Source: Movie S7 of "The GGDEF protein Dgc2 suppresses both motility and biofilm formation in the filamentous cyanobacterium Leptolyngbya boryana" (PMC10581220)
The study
The authors compare a laboratory wild-type strain with strains in which dgc2 is disrupted. This gene encodes a protein with a GGDEF motif, typical of enzymes that make the signalling molecule c-di-GMP. They examine filament movement, colony patterns on solid medium and biofilm formation.

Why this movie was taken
It belongs to the description of collective behaviour in colonies on BG-11 agar, in a section on the dgc2 deletion strain (Δdgc2); the strain is not named in this movie's own caption. In earlier work on another filamentous cyanobacterium, the authors called dense groups of filaments comet-like (wandering) or disk-like (rotating). This is a single greyscale, low-magnification time-lapse panel (1.25× objective, inverted microscope), with no fluorescent marker described; darker areas are denser in filaments. The printed clock runs from 0 to 998 min; the interval between images is not stated for this movie. Scale bar 0.5 mm.

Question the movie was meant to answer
How do dense groups of filaments in one field behave over many hours, and does their shape, position or direction of movement change?

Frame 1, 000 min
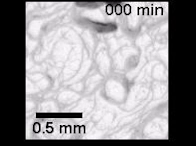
Filaments of *Leptolyngbya boryana*, chains of cells that move only as a unit, have spread over agar and gathered into a shared network of trails. In other filamentous cyanobacteria, gliding depends on type IV pili and a secreted polysaccharide (PMC9239167), and filaments that collide align instead of crossing, so bundles recruit more filaments (PMC8365994). A long, flexible chain can also bend back onto its own track and curl into a loop. A GGDEF protein such as Dgc2 would probably tune this through c-di-GMP, which in many bacteria shifts the balance between moving and settling. This movie's caption names no strain, but the same field appears inside a wider panel of Movie S3 labelled Δdgc2, so these filaments lack Dgc2. The movie asks whether dense groups keep their shape, place and heading over about 16 hours.

At the start, the population is already organized: thin bundles enclose sparsely occupied patches, some as nested arcs a few tenths of a millimetre across. Filaments are most concentrated in an elongated mass with a blunt, dense end and a fainter tail, a candidate comet. Others are packed into a compact round patch about 0.15 mm wide inside a curved bundle, a candidate disk, and a thick ring surrounds a nearly empty centre just beyond it. Whether these groups wander or rotate needs later frames.

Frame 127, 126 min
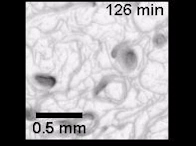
The population now shows two behaviours: some dense groups travel, while others circle in place and gather filaments. The elongated mass glides away from its dense blunt end and leaves within about 20 minutes, joining a much larger group just beyond the upper edge, as the wider Movie S3 view shows. A tongue from that joined group then runs along the upper and left margins at about 16 µm/min and folds into a compact group at the left by 96–104 min.

The candidate disk loosens into a ring by 64–84 min, fills in by about 108–114 min, then takes in a packet that arrives from beside the right-hand disk. That packet wraps over its top as a curved arm. Its texture turns counterclockwise, roughly once in 30 minutes, so this is a rotating disk.

The neighbouring ring circulates the same way. A packet joins its lower side at about 90–98 min and glides along the bottom, up the right, over the top and down the left by 126 min, at roughly 20–30 µm/min. Closed tracks thus keep filaments moving in place and gain density as more join. Another compact disk condenses at the right and holds position.

Meanwhile the thin arcs are extensively rerouted, so the trails are moving traffic rather than a fixed scaffold.

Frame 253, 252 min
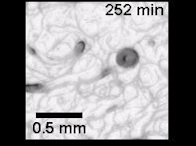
The travelling groups turn without coming apart, while one disk becomes the stable trap in this field. The comet at the left glides toward the disk until about 198 min, when a packet leaving the neighbouring ring meets it head to head. The two join by about 204 min and the combined group swings clockwise, first down, then back the way it came. It is leaving at the left edge by 252 min, trailing its tail. A second comet enters behind a blunt front at about 22 µm/min and bends counterclockwise from rightward to up the field.

The disk stays in place and turns counterclockwise about once in 19 minutes, or roughly 40 µm/min at its rim, nearly twice comet speed. It rounds up and widens from about 0.18 to 0.24 mm. Cyanobacterial division is probably too slow for this, so capture likely dominates: a small packet glides down onto its upper rim at 182–190 min and disappears into it.

Closure alone does not ensure trapping. The neighbouring ring's packets circulate counterclockwise for several laps, yet one leaves to meet the comet, another leaves after about 224 min, and the ring breaks into small loops by 252 min. The right-hand disk also thins by 148 min and disperses. Perhaps only sufficiently packed disks retain their filaments.

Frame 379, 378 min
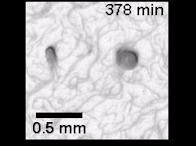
The comet stays cohesive while its path keeps bending both ways, and the disk shifts from growing to exchanging filaments. The second comet swings counterclockwise from up the field to leftward and then down at about 22 µm/min, passing just outside the left edge. At about 320 min it turns the other way, clockwise through leftward to up the margin and back into the field by 346 min, then bends counterclockwise again. The wider Movie S3 view keeps it in sight, so this is one group without a fixed handedness. By 378 min it heads up the field at about 16 µm/min. Its front is dense and its tail frayed, as if leading filaments slow or fold back while followers pack in behind.

The disk still turns counterclockwise every 19–20 minutes and stays near 0.23–0.24 mm wide, so continued growth by capture no longer fits. At 292–308 min a bulge on its lower right rim runs out as a spur, detaches and glides away, so the disk sheds filaments. A small packet rises to its lower left rim at 330–332 min, and a similar packet leaves leftward from there by 338–346 min. It probably glanced off, because it was heading against the turning rim.

A hooked group at the lower right opens into streaks within 20 minutes: curling alone does not make a disk.

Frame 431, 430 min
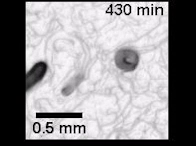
The disk grows by swallowing a whole comet, the clearest support yet for capture. A comet entering from the right glides to the disk at about 20 µm/min, touches its upper rim by 404 min, and feeds in head first, leaving only thin strands outside by 430 min. The newcomers are carried counterclockwise, over the top, down the left and round to the bottom, and form an inner hook, so they align with circulating neighbours. The disk ends darker by about a quarter and about 0.26 mm wide, so part of the gain is probably tighter packing or stacking. Its rotation slows during the capture, from about 17 to 12 degrees per minute, perhaps because arriving filaments must be brought into line.

The left comet turns clockwise through more than a half-circle, showing again that a group can bend either way. It grows paler and its old path stays lined with filaments, suggesting it sheds stragglers.

A far denser comet enters from the left at about 410 min. It advances at about 15 µm/min against about 19 for the pale one, so if packing more filaments together slows a group here, it does so only modestly.

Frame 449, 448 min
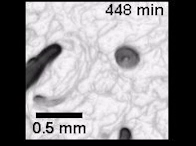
The disk carries its new members round counterclockwise with the rest. Its densest filaments travel from the bottom of the rim at 430 min, up the right side by 436 min and over the top by 444 min, toward the upper left by 448 min. That is about three-quarters of a turn in 18 minutes, or roughly 30 µm/min at the rim, about twice the dense comet's speed. In *Pseudanabaena*, rotating groups are likewise faster than wandering ones, about 29 against 16 µm/min on average (PMC8365994). Comet and disk may still be the same gliding machinery on open and closed paths, but something lets circling filaments go faster, perhaps a reused track. As the dense sector spreads and the inner hook fades, the newcomers seem to be mixing in, and the strands outside thin out.

The pale left comet keeps curving clockwise, opposite to the disk, so handedness is not shared across the population. Its head is densest along the inner side of the bend.

The dense comet advances about 14 µm/min and begins to bend clockwise, while a broader body with a shoulder follows it in. The wider Movie S3 view shows a separate comet joining its flank just outside the field at about 415–430 min, which accounts for that shoulder. Another dense comet enters from below at 440 min, heading roughly toward the disk.

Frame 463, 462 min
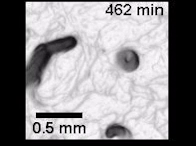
The dense comet absorbs the pale one, so travelling groups grow by capture just as the disk does. The pale comet keeps curving clockwise until its head meets the dense group's flank at about 452–456 min. By 462 min only a dark spur and thin trailing strands remain, probably because its filaments aligned with their new neighbours. The dense comet advances at about 13 µm/min and bends further clockwise. It sharpens into an elbow where the narrower front meets the broader body, so followers probably trace the bend the leaders made rather than swinging as a rigid block.

The comet from below does not reach the disk. It veers left and folds counterclockwise into an arch about 0.28 mm across, close to the disk's diameter. That is how a disk could begin, but the loop hasn't closed.

The disk's inner hook turns counterclockwise by up to half a turn, supporting continued rotation. Its filaments now pack against the right rim and thin at the left, so the newcomers are not evenly mixed.

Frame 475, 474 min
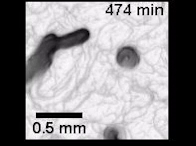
The dense comet and the broader body behind it now look like two groups advancing together. The tip moves at about 13 µm/min and the elbow at nearly the same pace, so the front arm stays about 0.36 mm long. My suggestion that followers trace the leaders' bend no longer fits, since such a bend would stay in place on the agar. The rear group probably drives its own blunt front into the leading group, forming the growing knob at the elbow's outer side, the flank where another comet had joined. The captured pale comet's spur travels forward along the inner flank, closing on the elbow at roughly 19 µm/min, so absorbed filaments still glide.

The disk's dense sector passes counterclockwise from the right rim over the top by 468 min and onto the left side by 474–476 min, nearly half a turn at about 30 µm/min, still more than twice comet speed.

The lower arch loses its right limb as filaments follow over the top and down, then appears as a rounded patch with a dense core. It may be curling into a disk, but its lower part lies outside the field.

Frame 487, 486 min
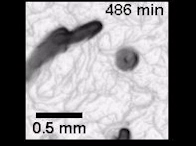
The two joined groups are aligning into one column. The elbow opens as the rear body's heading swings clockwise toward the front arm, while the arm tilts slightly the other way. The tip glides at about 14 µm/min and the elbow at about 12, so the arm remains about 0.35 mm long. Curved striations across the outer knob suggest that rear filaments bend there to align with those ahead. The captured spur still advances faster, at about 19 µm/min, and shrinks to a small tooth at the elbow's inner side.

The disk stays about 0.25 mm wide and turns counterclockwise by nearly half a turn. Its dense sector is carried from the left side round the bottom by about 484 min and onto the lower right rim by 486 min, so steady circulation accounts for where the dense arc now lies.

The lower patch disperses to faint arcs as its comet passes below the edge. A blunt head emerges beside it from 478–480 min, moving up the field at roughly 12–14 µm/min. In the wider Movie S3 view this is the same comet, rounding the bottom of a tight counterclockwise loop. It is circling, but as an open comma with a distinct head rather than a closed disk.

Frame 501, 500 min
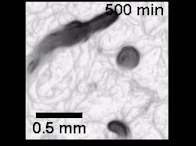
The two joined groups are settling into one column about 1.1 mm long, while the comet at the lower edge turns again. The tip and the junction behind it both glide at about 14 µm/min, but the outer knob flattens and lags at about 12 µm/min, so its filaments are probably being drawn into line. The captured spur passes the junction at about 17 µm/min and becomes a barb angled back along the leading arm. The column's paler, narrowing rear is now inside the field, with a small dense packet behind it.

The lower comet bends counterclockwise from up the field to leftward in about 10 minutes, making a tight comma. This fits repeated looping and revives the possibility of a young disk, though the path is still open. A sparse packet just ahead of it leaves along another trail at roughly 20 µm/min, so proximity alone does not ensure recruitment.

The disk stays in place; its dense rim arc shifts counterclockwise from the right to the top and upper left, consistent with continued rotation.

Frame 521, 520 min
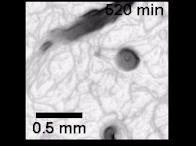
The column leaves the field as a unit, its tail thinning as it goes. Its front crosses the upper edge; the outer knob stretches along the flank and glides at about 12 µm/min, while the captured spur shrinks to a notch. Slower or less aligned filaments are probably shed behind, leaving a pale, stepped rear and lined tracks. The small packet follows at about 12–13 µm/min, staying compact without joining, so a shared track alone does not ensure merging.

The lower comet keeps curling counterclockwise, from leftward to down the field, while its right limb fades to pale concentric arcs. It formed a similar arch about 45 minutes ago, and the wider Movie S3 view shows that this is the same group, so it has made one full lap of a loop close to the disk's size. That strengthens the young-disk idea, although its head has not joined its tail.

The disk holds its place and width and makes about three-quarters of a counterclockwise turn. A dense rim sector shifts from lower right to upper right after 508 min, and the inner hook tightens into a small central ring, as though filaments there have coiled.

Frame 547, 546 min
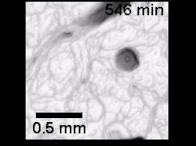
The disk completes nearly a full counterclockwise turn while staying in place at about 0.25 mm wide, so its similar appearance at both ends of this interval hides constant movement. A dense corner on its rim serves as a marker: it travels from the right side over the top by 528 min, down the left by 532–536 min and back to the lower right by 542 min. The period is about 27 min, or roughly 28 µm/min at the rim, about twice the column's pace. Perhaps circling filaments meet less resistance on a worn, slime-coated track.

The column's rear leaves at about 13 µm/min over a filament-lined path. The packet behind it slows to about 10 µm/min, shrinks to a streak and drops back, probably shedding filaments. Another small packet glides past the disk uncaptured.

The lower comet sinks out of view, leaving pale arcs. A very dense edge appears about 0.3 mm to its right at 544–546 min. The wider Movie S3 view shows that it is the same comet, which has run rightward along the lower margin instead of repeating its tight loop. Its second lap has therefore opened out, which weakens the young-disk idea.

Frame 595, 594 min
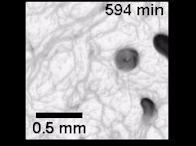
The speed gap between disk and comets widens to about threefold, chiefly because the comets now crawl. The disk stays in place and makes about one and three-quarter counterclockwise turns: its off-centre inner hook and dense rim arc return to similar orientations about every 28 min, or roughly 28 µm/min at the rim. The comet from the lower edge covers only 9–10 µm/min, less than half the pace of comets here around 230–310 min. Perhaps it must open new track, while circling filaments reuse theirs; in *Pseudanabaena*, wandering groups speed up when they cross older trails (PMC8365994). Because the disk has slowed too, from about 19 to 28 minutes per turn, a general loss of speed across the colony probably adds to the effect.

That comet runs nearly straight until about 578 min, then bends counterclockwise. As it is the earlier looping group, it is wandering, which weakens the young-disk idea further. Filaments are densest along its front and flanks, fading into a pale tail, so leaders probably hold back or fold while stragglers drop off.

Another very dense comet enters from the right at 578 min, advancing at a similar pace past the disk's upper right. A sparse packet reaches just below the disk by 554 min, then seems to fan out rightward, uncaptured.

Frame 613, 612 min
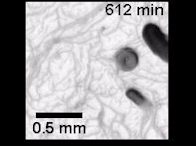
The filaments of the lower comet turn by following their leaders. The group bends counterclockwise from roughly up the field to up-and-left, then straightens by 604–606 min, while its pale tail still curves through the place where the head turned. This is the path-tracing that failed for the merged column, so a group probably turns this way when nothing pushes from behind. The comet glides at about 10 µm/min and passes roughly 0.2 mm below the disk, uncaptured so far.

The very dense comet advances at about 8 µm/min past the disk's upper right, its front veering clockwise. It is the slower of the two by only a little, so heavy packing has at most a small cost here. Its neighbouring flank stays about 0.15 mm from the disk, and neither visibly deflects the other, suggesting that recruitment needs contact.

The disk keeps its site and 0.25 mm width. Its dense rim arc shifts counterclockwise from lower right to upper right after 604 min, consistent with continued rotation.

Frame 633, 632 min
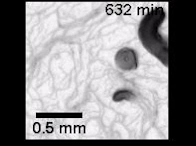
The disk pulls an escaping or arriving bundle into its rotation, while both comets steer away from it. Between 620 and 624 min, a loosened bulge moves counterclockwise from the left rim to the lower left, beside a thin external strand. At 628 min a dense tangential spur joins that strand to the lower right rim; by 632 min it lies flat on the right side, leaving a corner. Its free end travels at roughly 30 µm/min, matching the rim, so circulating filaments probably draw it in by alignment. Whether they are newcomers or members that briefly strayed is unclear, and a faint haze below suggests some were left outside.

The very dense comet swings clockwise from up-left to up-right, but its elbow shifts only slightly, so here too followers mostly trace the leaders' bend. An inner side bundle folds against it.

The lower comet curls counterclockwise to down-left at about 8 µm/min, densest on its outer edge. Its tight arch could begin another loop, but remains open.

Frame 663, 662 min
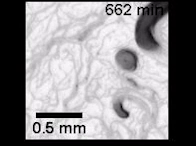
The disk now sheds filaments, so capture is reversible. A loosened corner on its rim circles counterclockwise from the lower right over the top by 642 min and down the left by 652 min. A strand appears beneath the disk at 648 min, lengthens outward as the loose sector arrives, and separates by 662 min as a short streak to the lower right. Poorly aligned rim filaments probably glide off tangentially, yet the disk stays 0.23–0.25 mm wide. Rotation takes about 30 min, slightly slower than before.

The very dense comet's rear enters the field and follows the bend at roughly 10 µm/min, while the elbow barely drifts. Its flank comes within about 0.07 mm of the disk without merging, strengthening the idea that recruitment needs contact.

The lower comet curls counterclockwise from down-left to down-right at about 8 µm/min, with its densest edge now inside the bend. Shed filaments trace its loop, still open. A sparse packet runs back along the departed column's trail, suggesting that trails guide filaments without fixing direction.

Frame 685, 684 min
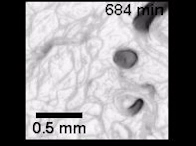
The lower comet has almost curled onto its own path: its head swings counterclockwise from down-right to up-right at roughly 11 µm/min, following a tight arc inside its pale older tracks. This revives the young-disk idea, since near-overlap could let leaders align with stragglers, but the head has not met its tail.

The mature disk still rotates counterclockwise, now with a slightly egg-shaped outline that turns too, so its filaments circulate coherently. The long axis takes about 18 minutes per half turn, giving a 35-minute period, slower than before. A new faint strand below suggests it is still shedding.

The shed streak glides away at up to 19 µm/min until about 672 min, then slows and bends down the lower comet's outer track, against that comet's original direction. The packet on the old column trail covers about 18 µm/min, while the very dense comet's rear withdraws around its bend at about 10 µm/min. I may have underestimated the cost of packing, although trail reuse could also explain the difference.

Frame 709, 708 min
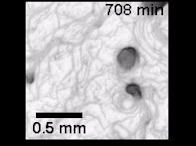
The lower comet does not close its loop; it overshoots and starts a tighter bend. Its head glides up beyond the earlier arc, then curls counterclockwise to face left and slightly down, at about 11 µm/min, about 0.15 mm below the disk. The loop's centre has therefore moved, which weakens the idea that stragglers guide leaders onto their own track. The compact comma could still coil into a disk.

The mature disk turns counterclockwise: a dense rim corner passes from the bottom (692 min) to the top, a 34-minute period. A strand touches that corner at 692 min, then fades, so capture and shedding can't be separated.

The very dense comet leaves at about 10 µm/min, shedding filaments that line its bend as parallel arcs.

The old column trail carries small packets both ways. One glides down-left at about 20 µm/min, then apparently turns down the left edge, darkening and slowing, as if leaders held back and followers packed in; an unseen group joining there is possible.

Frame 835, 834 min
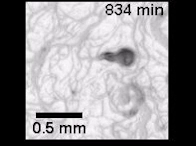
The disk breaks open, so even a mature trap can release its filaments. It keeps rotating counterclockwise to the end, about once in 37 minutes until 820 min and then slower still. It stays about 0.25 mm wide but slightly egg-shaped, with a dense sector that travels round with the rotation. From 806 min that sector moves from the right side over the top, and at about 816–820 min it runs off the upper left rim along the direction of circulation instead of following the curve. By 834 min a tapered arm reaches about 0.2 mm past the former left rim and the round body shrinks to about 0.2 mm. No group was approaching there, so this is unwinding rather than capture; perhaps the packed sector's aligned filaments were too stiff together to keep bending.

The lower comet does not become a young disk. Its head points downward by about 744 min, then from about 760 min the dense part retreats over the top and down the right limb it climbed earlier, leaving paler filaments behind and thinning to a small packet at the loop's bottom. The simplest explanation is that many filaments reversed their gliding direction, while others lagged, spreading the group along its old track. Cohesion therefore probably requires shared polarity as well as alignment.

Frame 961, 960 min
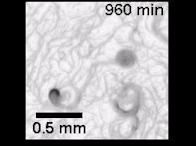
The disk's opening proves to be a partition: some filaments leave as a comet and the rest stay. By 856 min the arm has become a dense group joined to the disk by a thinning tail; by 876 min it has separated, gliding down-left at about 14 µm/min. The remaining disk keeps its site and is about 0.19–0.20 mm wide. It loses about two-fifths of its darkness by 858 min and three-fifths by about 906 min, so it probably keeps shedding or spreads into fewer layers. Its rotation also fades out: after about 860 min its internal pattern stays put and no turning can be detected. The filaments left behind may be stalled or moving in conflicting directions. Being trapped is a reversible state.

The new comet first bends counterclockwise, the parent disk's rotation sense, then curls clockwise from about 880 min and makes well over a full turn by 960 min at about 10 µm/min. Handedness can therefore change within a group. Its track is about 0.3 mm across, a possible young disk, but its head remains distinct. Another comet crosses the upper left corner at 902–924 min without joining anything.

The lower loop persists as a loose ring, so I dismissed it too soon. A dense arc appears on its left from about 930 min and glides counterclockwise to the bottom, where a strand lengthens outward at 948–960 min, so the ring is probably draining.

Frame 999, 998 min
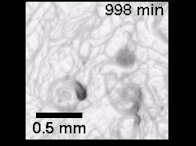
The population ends with one small disk that no longer visibly turns, a comet that has still not become a disk, and a ring dividing its traffic. The young comet continues clockwise at about 11 µm/min, completing roughly another half-turn. It now swings wider than its earlier loop, so trails do not hold it tightly and young-disk formation remains unproven. Paler concentric arcs inside probably mark shed filaments and old tracks.

The lower ring's dense packet travels counterclockwise from lower left to lower right by 980–984 min. Some filaments then climb the right rim, while a strand lengthens downward by 992–998 min, so at this point the ring drains into the trail below. The earlier packet there circles clockwise through a smaller loop, suggesting that rotation sense follows which branch filaments take.

The mature disk holds its site at about 0.20 mm wide, pale and even, with no detectable rotation. Its filaments may have settled, or be gliding in mixed directions that cancel out. Over 16 hours, then, groups repeatedly change shape and heading through capture, shedding and splitting, while closed circulation can anchor some filaments for hours before it fails.

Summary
*Leptolyngbya boryana* filaments glide over agar. They probably align on contact, so groups gain members by capture and lose those that lag, turn off or reverse. Thin trails carry traffic throughout and are repeatedly rerouted.

Comets wander, bending either way and often leaving stragglers along their tracks. They slow over the movie, from about 20–25 µm/min at 226–312 min to about 9–11 µm/min after 556 min. One compact disk stays near one site. It loosens into a ring at 64–84 min, refills by about 114 min and rotates counterclockwise from about 100 to 850 min. Its period is about 19 minutes at 160–340 min, about 25–28 minutes after it swallows a comet at 404–430 min, and about 37 minutes by 800 min. A dense comet is joined by another on its flank, absorbs a paler one by 462 min, and leaves as a column from 520 min.

Later, groups come apart. The disk sheds a strand by 662 min; a lower comet loops, then spreads along its track by 834 min. The disk opens from about 816 min and releases a comet by 876 min. A smaller, paler disk remains at 998 min, with no detectable rotation after about 860 min.

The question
The movie answers this clearly for this field: dense groups change shape, position and direction, but to different degrees. Comets travel, bend, merge and spread apart (204, 462, 520 and 834 min). The disk rotates almost in place for over 12 hours while its width, packing and speed change, sheds small groups (292–308 and 648–662 min), and partly converts into a comet at 816–876 min. Disk and comet are therefore exchangeable states, although no comet was seen to become a lasting disk.

The same field lies inside a wider panel of Movie S3 labelled Δdgc2, so these filaments lack Dgc2. That view also settles the identity of several groups that cross the field edge. There is no wild-type colony at this stage to compare, so the movie cannot show what Dgc2 does to comets and disks. In Movie S2, which starts from sparse filaments, wild-type filaments mostly lengthen in place while Δdgc2 filaments change position.

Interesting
1. The disk divides its members, and then its rotation fades: a dense sector runs off the rim along the direction of circulation (816–834 min), and the filaments left behind show no turning after about 860 min. Perhaps the most strongly aligned filaments leave together, and the rest lack a shared direction. The split and the fading are clear; the cause is a guess, and paling makes slow or mixed movement hard to see. Sparse fluorescent labelling of filaments could show who leaves and whether the rest still glide.

2. The disk's rim is about two to three times faster than the comets, and both slow together: rim speed falls from about 40 to 21 µm/min, comets from about 22 to 10. In *Pseudanabaena* too, rotating groups are faster than wandering ones, and wandering ones speed up on older trails (PMC8365994). Reused, slime-coated tracks may ease gliding, while drying agar, ageing filaments or the lighting could slow the whole colony. I am fairly sure of both trends and unsure of the causes. Matched groups on fresh and pre-travelled agar, at constant humidity, would separate them.

3. Turning sense is not fixed: one comet turns counterclockwise, clockwise and counterclockwise again within about 100 minutes (252–378 min), and the comet released by the counterclockwise disk first bends that way, then circles clockwise (880–998 min). Turning may depend on contacts, local trails or group shape rather than an inherent filament twist. I am fairly sure of the switches, from two cases. Tracking many groups on trail-free agar would test for bias.

